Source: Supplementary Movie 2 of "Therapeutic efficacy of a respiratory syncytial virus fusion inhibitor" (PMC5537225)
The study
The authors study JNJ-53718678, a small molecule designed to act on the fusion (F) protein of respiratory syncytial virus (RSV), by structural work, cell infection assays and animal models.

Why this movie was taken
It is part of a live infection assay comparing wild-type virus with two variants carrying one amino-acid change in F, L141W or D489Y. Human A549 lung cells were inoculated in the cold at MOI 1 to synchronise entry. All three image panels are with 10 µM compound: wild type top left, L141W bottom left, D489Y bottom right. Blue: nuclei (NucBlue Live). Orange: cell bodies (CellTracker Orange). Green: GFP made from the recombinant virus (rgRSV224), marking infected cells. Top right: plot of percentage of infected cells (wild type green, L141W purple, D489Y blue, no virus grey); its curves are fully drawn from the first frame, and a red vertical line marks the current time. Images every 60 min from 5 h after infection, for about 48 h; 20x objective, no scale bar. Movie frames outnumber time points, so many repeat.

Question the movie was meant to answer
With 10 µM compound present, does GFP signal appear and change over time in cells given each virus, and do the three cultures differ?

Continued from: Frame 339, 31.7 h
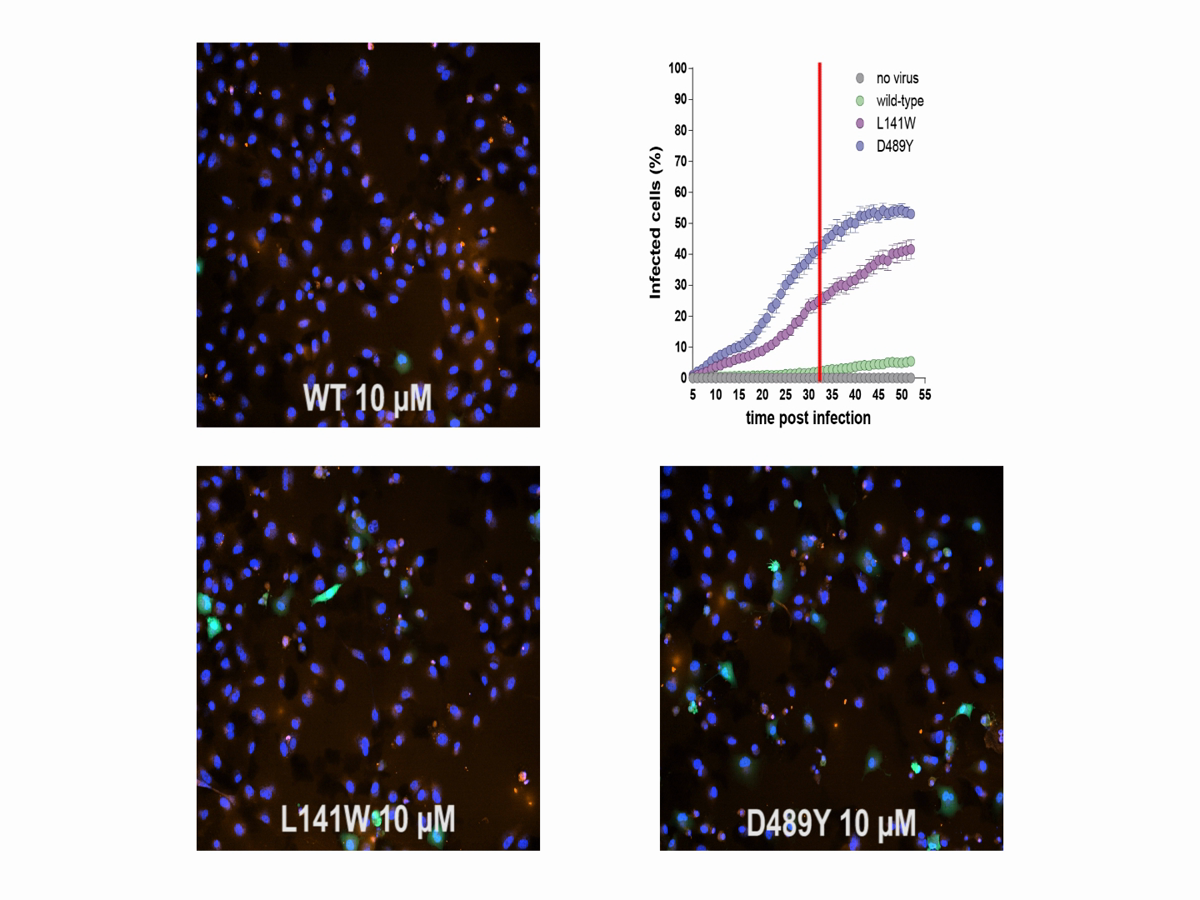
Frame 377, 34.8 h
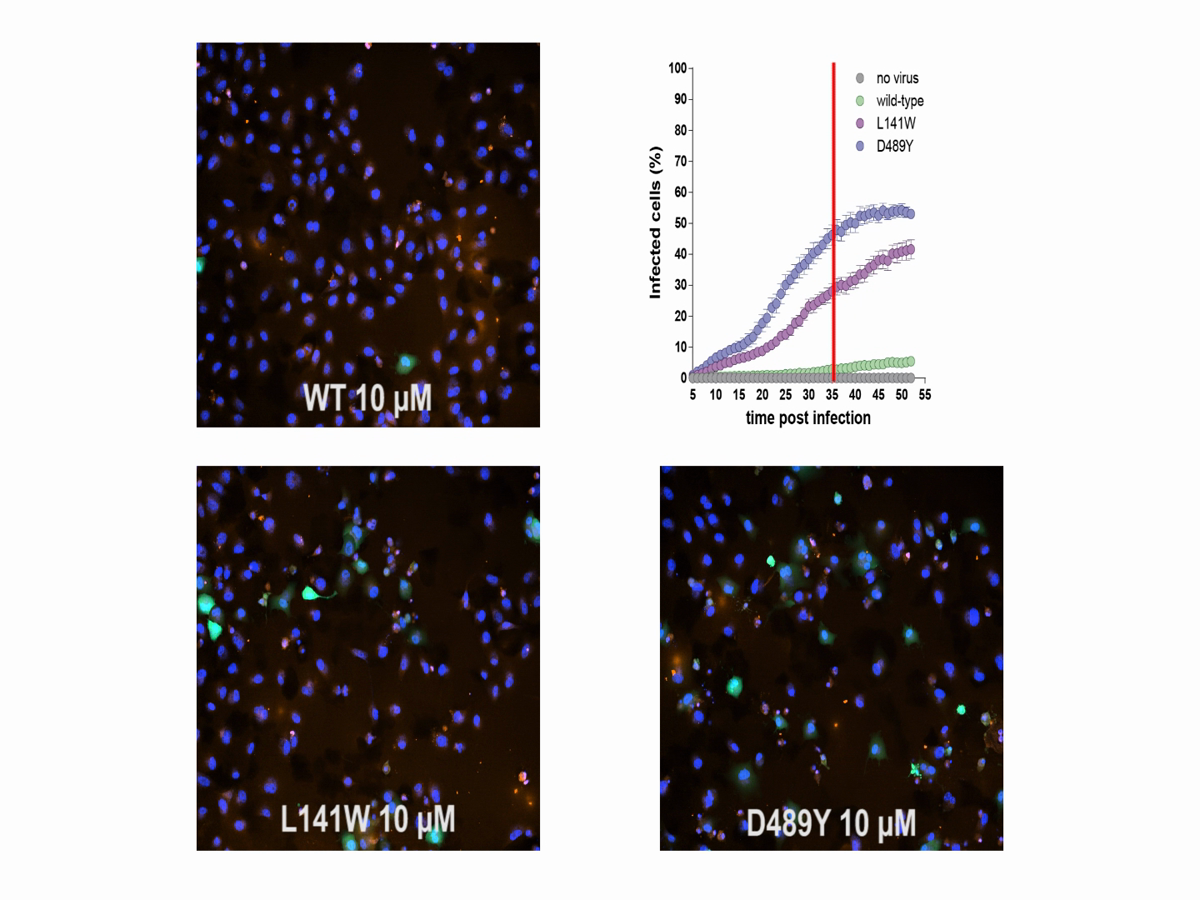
Heavy viral expression leaves at least one infected cell able to crawl. In L141W, the bright spindle cell moves left, broadening at its front and drawing out a thin rear tail, as a polarised cell does when its front advances faster than its rear lets go. Its actomyosin machinery is therefore probably still working; in other work RSV itself raises the motility of A549 cells (PMC5142808). GFP strengthens in cells at both side edges, and faint GFP appears among cells right of the central cluster, where spread or late expression is possible.

In D489Y, loss and replacement continue together. The spread cell at the right edge contracts to a small bright body, the lower-right clump becomes ragged, and the small clump at the left disappears, probably through death and detachment. The newly bright left cell rounds up but stays intact. Near the top, GFP strengthens around two close groups of nuclei, possible syncytia or local foci.

In wild type, the low breakthrough cell and a separate one at the left edge both brighten, with dark neighbours. Near 35–36 h, D489Y is about 47%, L141W 28–29% and wild type 2–3%, so D489Y has not yet plateaued.

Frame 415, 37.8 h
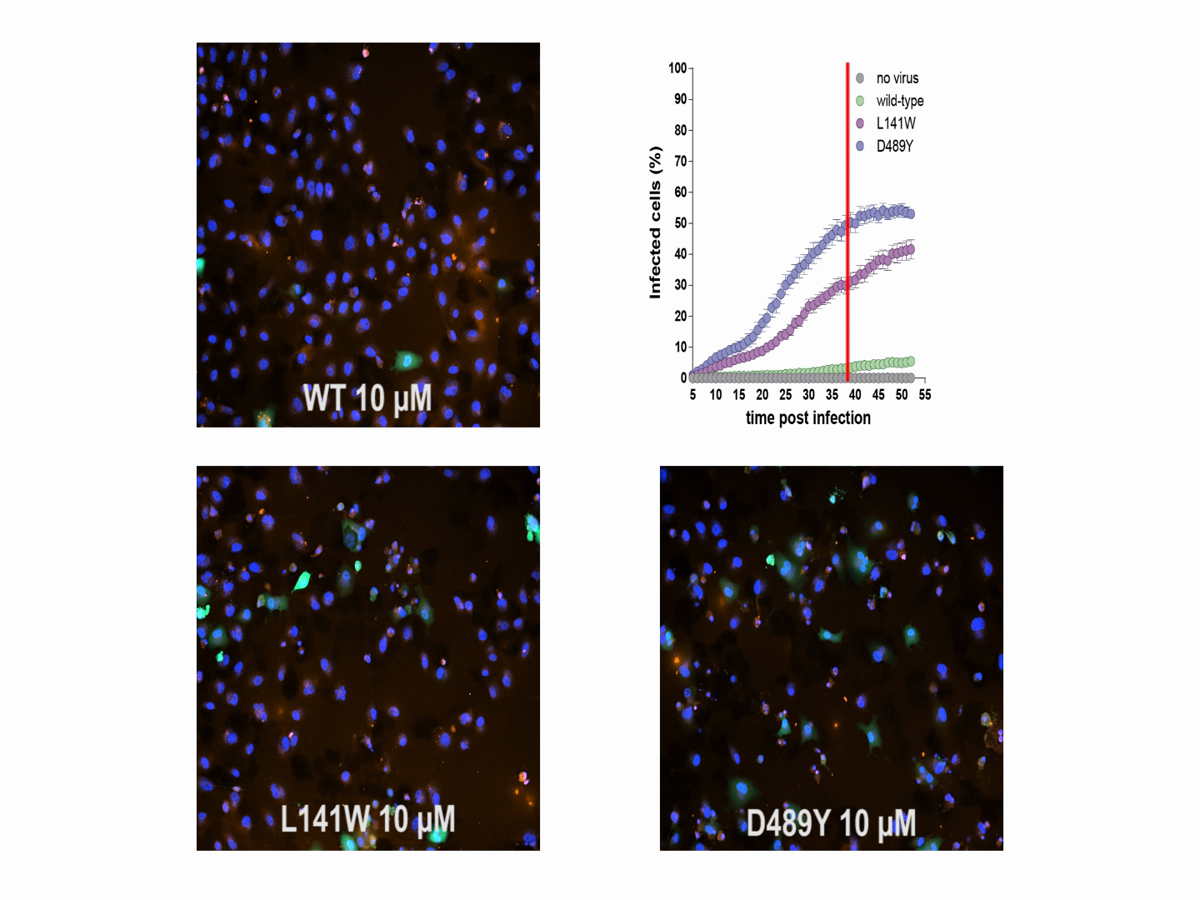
Infection with L141W is now reaching the destructive stage seen earlier with D489Y. At the right edge of the L141W culture, a broad GFP-filled body holding at least four nuclei, a likely syncytium, collapses within the last hourly step into bright, ragged pieces. The large GFP-filled cells at the left edge shrink to small clumps in the same step, probably as their cytoskeleton fails and they die. The crawling cell has pulled in its rear tail and reshaped into a compact wedge, so it still controls its shape.

In D489Y, the rounded left cell shrinks and then vanishes, and the lower-right clump and right-edge body are also gone, favouring death with detachment. Dimmer GFP extends around several nuclei near the top, so losses are still being replaced.

In wild type, a cell at the left edge of the central gap gains faint GFP from about 36 h, almost where the first breakthrough cell disappeared some eight hours earlier. That position suggests the lost cell infected a neighbour before it died. Faint GFP also appears in a distant cell near the right edge and another at the lower left, and the low breakthrough cell persists. Near 38–39 h, D489Y is about 50%, L141W 30% and wild type 3%.

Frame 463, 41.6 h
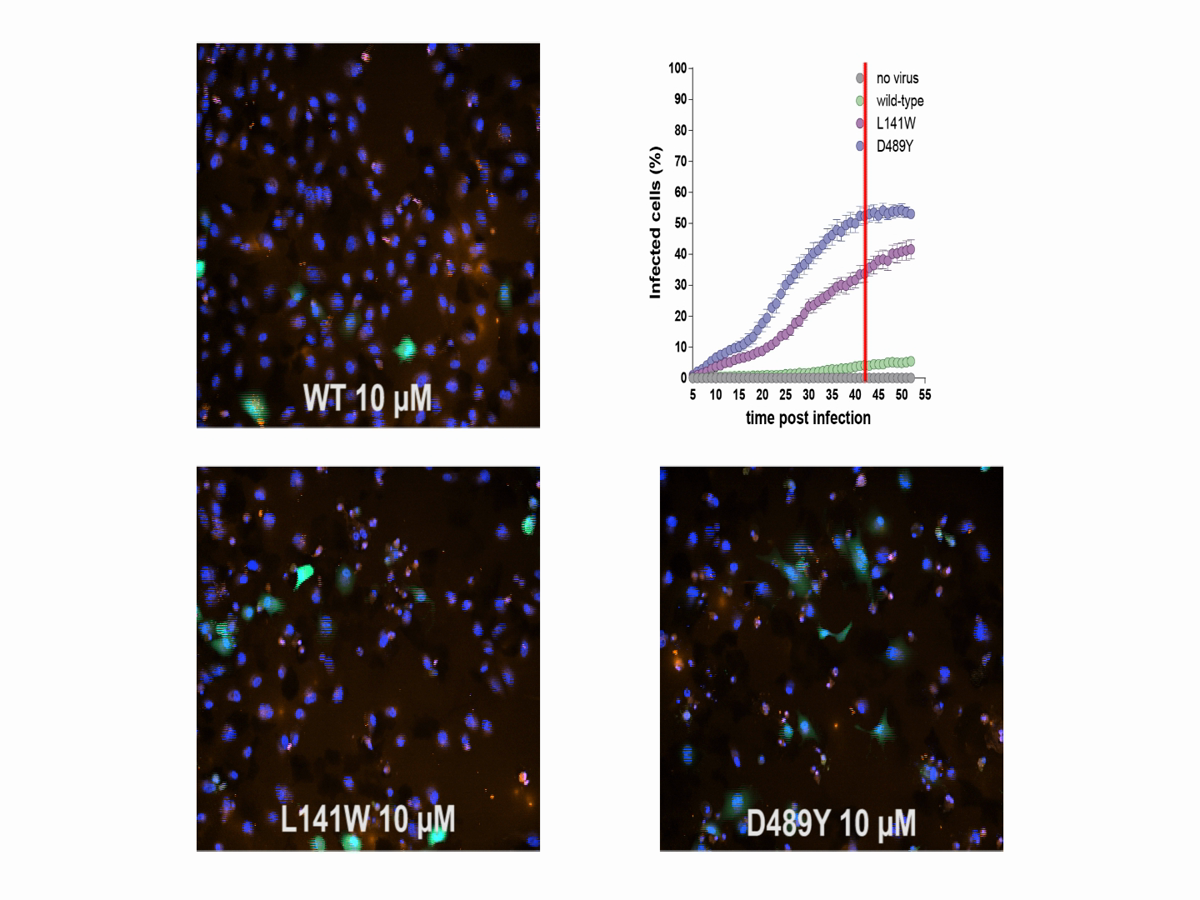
D489Y infection is approaching a balance between gain and loss, while L141W still climbs and wild type leaks through slowly. Near 42 h the infected fraction is about 52–53% for D489Y, 34% for L141W and 4% for wild type. In D489Y, the small bright upper-left cell disappears, but GFP widens around the nuclei near the top, and a cell below them draws out into a winged shape. Death of positive cells and fewer reachable targets probably both limit the rise.

In L141W, the large GFP-filled cell at the upper cluster fades within about two hours, leaving small nuclei or fragments, consistent with lysis. The bright crawling cell keeps reshaping without collapsing, and GFP extends among left-edge neighbours, probably by local spread.

In wild type, the low breakthrough cell becomes compact and the lower-left cell brightens strongly. Beside the gap, the faint cell at the site of the first breakthrough is joined by several neighbours that turn positive one after another. A group growing outward from that site favours limited local spread over independent late starts, though slow first-round expression remains possible.

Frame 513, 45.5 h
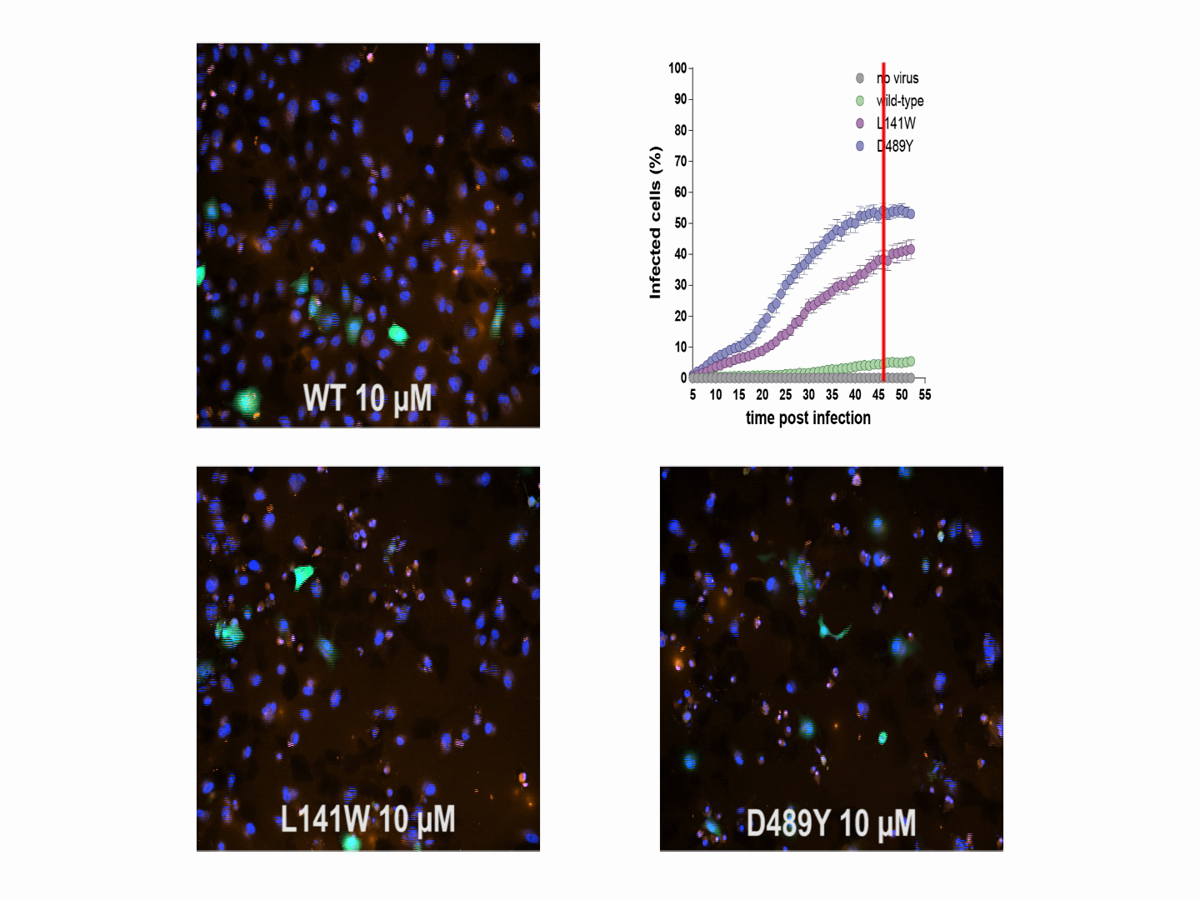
D489Y's infected fraction has reached its plateau, near 53–54%, as cell death catches up with new infection. In this field visible GFP has already been shrinking since about 36 h, so here losses lead. Near the top of the culture, the right-hand GFP-filled group loses its signal within about an hour while its nuclei stay in place, as when a dying cell's membrane leaks; the left-hand group persists around clustered nuclei. Lower down, a star-shaped cell pulls in its processes and becomes a small, bright ball, probably dying. Small nuclei are now about half of those in the D489Y field and a third in L141W, but only about one in eight in the densely populated wild-type layer, so the damage follows infection rather than the shared compound.

L141W still rises, to about 38%, despite losses: the right-edge cell fades over roughly two hours, and the positive cell left of the crawling cell breaks into fragments that are dark an hour later. A cell below the upper cluster gains GFP. The crawling cell survives.

In wild type, near 5%, the neighbouring faint cells brighten and the right-edge cell elongates. This cluster favours limited local spread, perhaps through incomplete F inhibition; resistant virus is untested.

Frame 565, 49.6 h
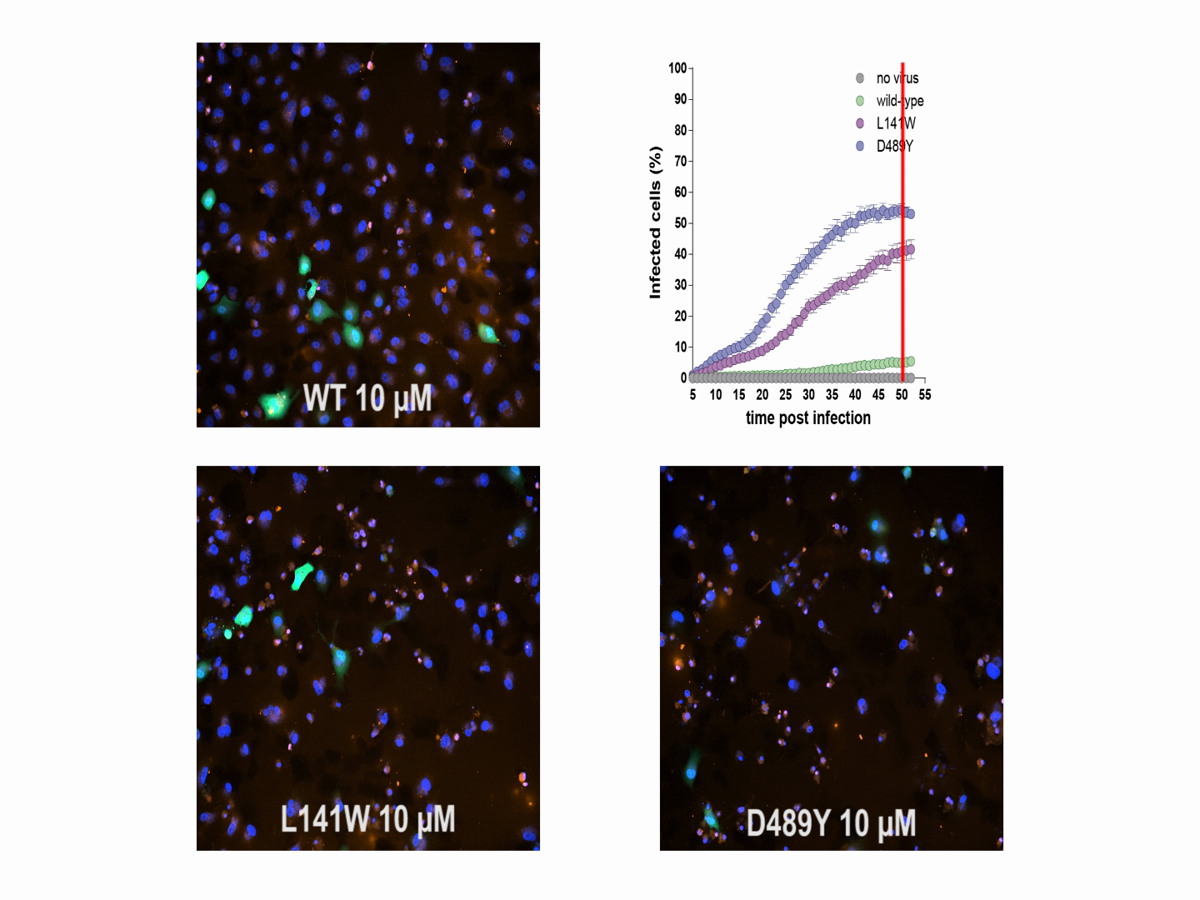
Infected cells are now being lost faster than they are replaced in this D489Y field. Between 47 and 48 h the GFP-filled group around clustered nuclei and the winged cell below it lose their signal, and another to the right fades. Condensed nuclei and specks of GFP stay where the group was, so its membranes probably failed, letting GFP leak out, rather than the whole syncytium lifting off. The small bright ball had gone an hour earlier, completing its likely death. The lone compact wild-type cell, after shrinking, also vanishes between 47 and 48 h, probably by dying.

In L141W, the GFP-filled group near the left edge contracts into one bright cell with a small body beside it. The cell below the upper cluster extends long, thin processes, and the crawling cell lengthens; such processes recall the filopodia that RSV induces in A549 cells in other work (PMC5142808).

In wild type, GFP brightens in the neighbouring group, supporting limited local spread, but one member shrinks into ragged pieces.

Near 50 h, D489Y stays near 54%, L141W reaches 41% and wild type 5%. D489Y's percentage can hold while cells disappear, because infected and total counts may shrink together.

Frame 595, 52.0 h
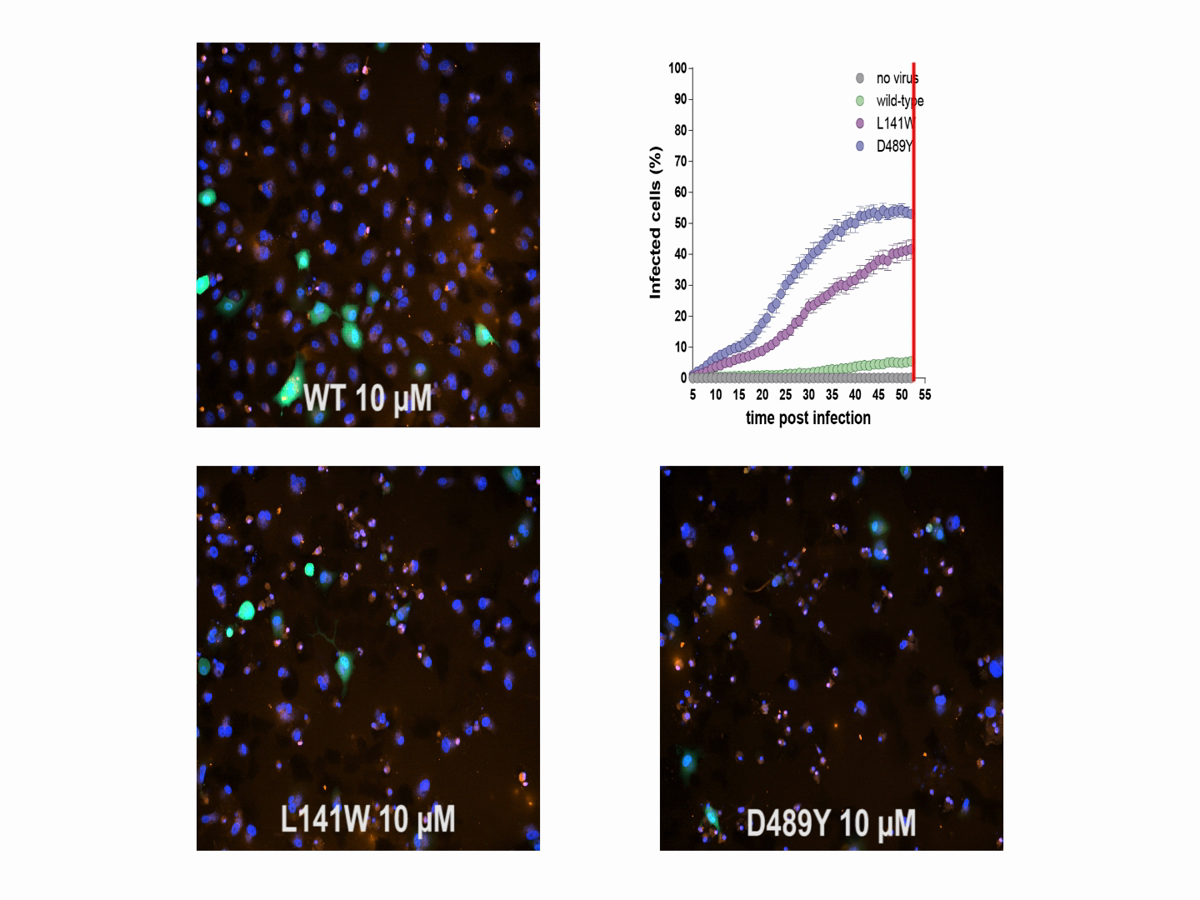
The cultures end at different stages of the same infection. In L141W, the long-lived crawling cell contracts within one step into a small GFP-bright ball and stays there, so its motility has finally failed, probably as it begins to die; one image series cannot exclude mitotic rounding. The cell with long processes keeps one branched process, while a fainter neighbour pulls in its own and becomes compact. D489Y gains no clear new positives among its sparse survivors, and its left-side infected cell rounds up.

In wild type, the ragged cell loses its GFP, leaving small fragments, but the neighbouring group persists and another nearby cell gains faint GFP. The lower-left cell elongates, still able to change shape.

Final fractions are about 53% for D489Y, 42% for L141W and 5–6% for wild type. In the authors' companion recording without compound the order is reversed: about 98% for wild type, 90% for L141W and 78% for D489Y. Faster intrinsic growth therefore cannot explain the variants' lead here; their F probably works despite the compound, while wild-type F is strongly but incompletely blocked. Both variants still fall short of their compound-free levels, so their escape is partial.

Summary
RSV enters a cell when its F protein springs from the prefusion form and merges viral and cell membranes; the polymerase then expresses the delivered genome, including GFP. From other work, this class of compound binds a pocket beside the fusion peptide and holds F in its prefusion form (PMC8475503). Faint GFP reached detection in a few D489Y and L141W cells at 10–12 h; by 13 h about a dozen and half a dozen were positive, and one wild-type cell followed by about 15 h. D489Y accelerated from about 17 h. Between 19 and 20 h a GFP-positive D489Y cell fused with a dark binucleate neighbour, sharing and diluting its GFP; that syncytium and a second probable one collapsed by 26 h. Infected cells had begun to shrink and vanish by 14–18 h. From 26 h such losses mounted while others became positive, and the D489Y fraction levelled near 53% after about 42 h. L141W followed more slowly, with marked collapse by 38 h, and was still rising at 42%. Wild type reached only 5–6%, mostly late. The D489Y field fell from about 140 to 90 nuclei, half of them small; L141W lost fewer; the wild-type layer stayed near 145.

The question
GFP appears in all three cultures, and they differ: D489Y rises earliest and highest, L141W follows, and wild type stays low. The movie answers this clearly as a comparison, with the ranking resting mainly on the plotted counts. The 5.0 and 8.0 h frames show the dark lag, 21.8 h the divergence and fusion, and 34.8 h spread and loss together. The 52.0 h images alone would mislead: wild type shows more bright cells than D489Y, because many D489Y positives have been lost. The companion recording without compound reverses the ranking, at about 98% for wild type, 90% for L141W and 78% for D489Y, so growth differences do not explain the result. Wild type is strongly but incompletely blocked, and both variants escape only partly. The movie does not show how each change does it, whether by weaker binding or easier triggering of F.

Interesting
Wild-type positives form a late neighbouring group, starting at about 36 h almost where the first breakthrough cell vanished at 28–29 h. This may be local spread through incomplete inhibition, or emerging resistance. Fairly sure of local spread, unsure of why F worked. Test: block new entry with neutralising antibody after 12 h, and sequence F from late virus.

Many condensed nuclei in the variant cultures lack visible GFP at 52 h. Some are certainly infected cells that lost GFP: D489Y groups went dark within an hour at 43 and 48 h while their nuclei stayed. Others may be uninfected bystanders killed by signals from infected neighbours. Confident of the first, unsure how many are the second. Test: track each nucleus alongside caspase and membrane-integrity reporters, with a nucleus-retained infection marker.

One GFP-bright L141W cell, positive from about 16 h, kept reshaping and crawling until 50 h while other infected cells collapsed. RSV can itself raise A549 motility (PMC5142808); host state, such as survival signalling or avoiding fusion with neighbours, may set tolerance. Sure of the survival, but it is one cell. Test: track many infected cells for GFP, motility and time of death, with a membrane label to score fusion.

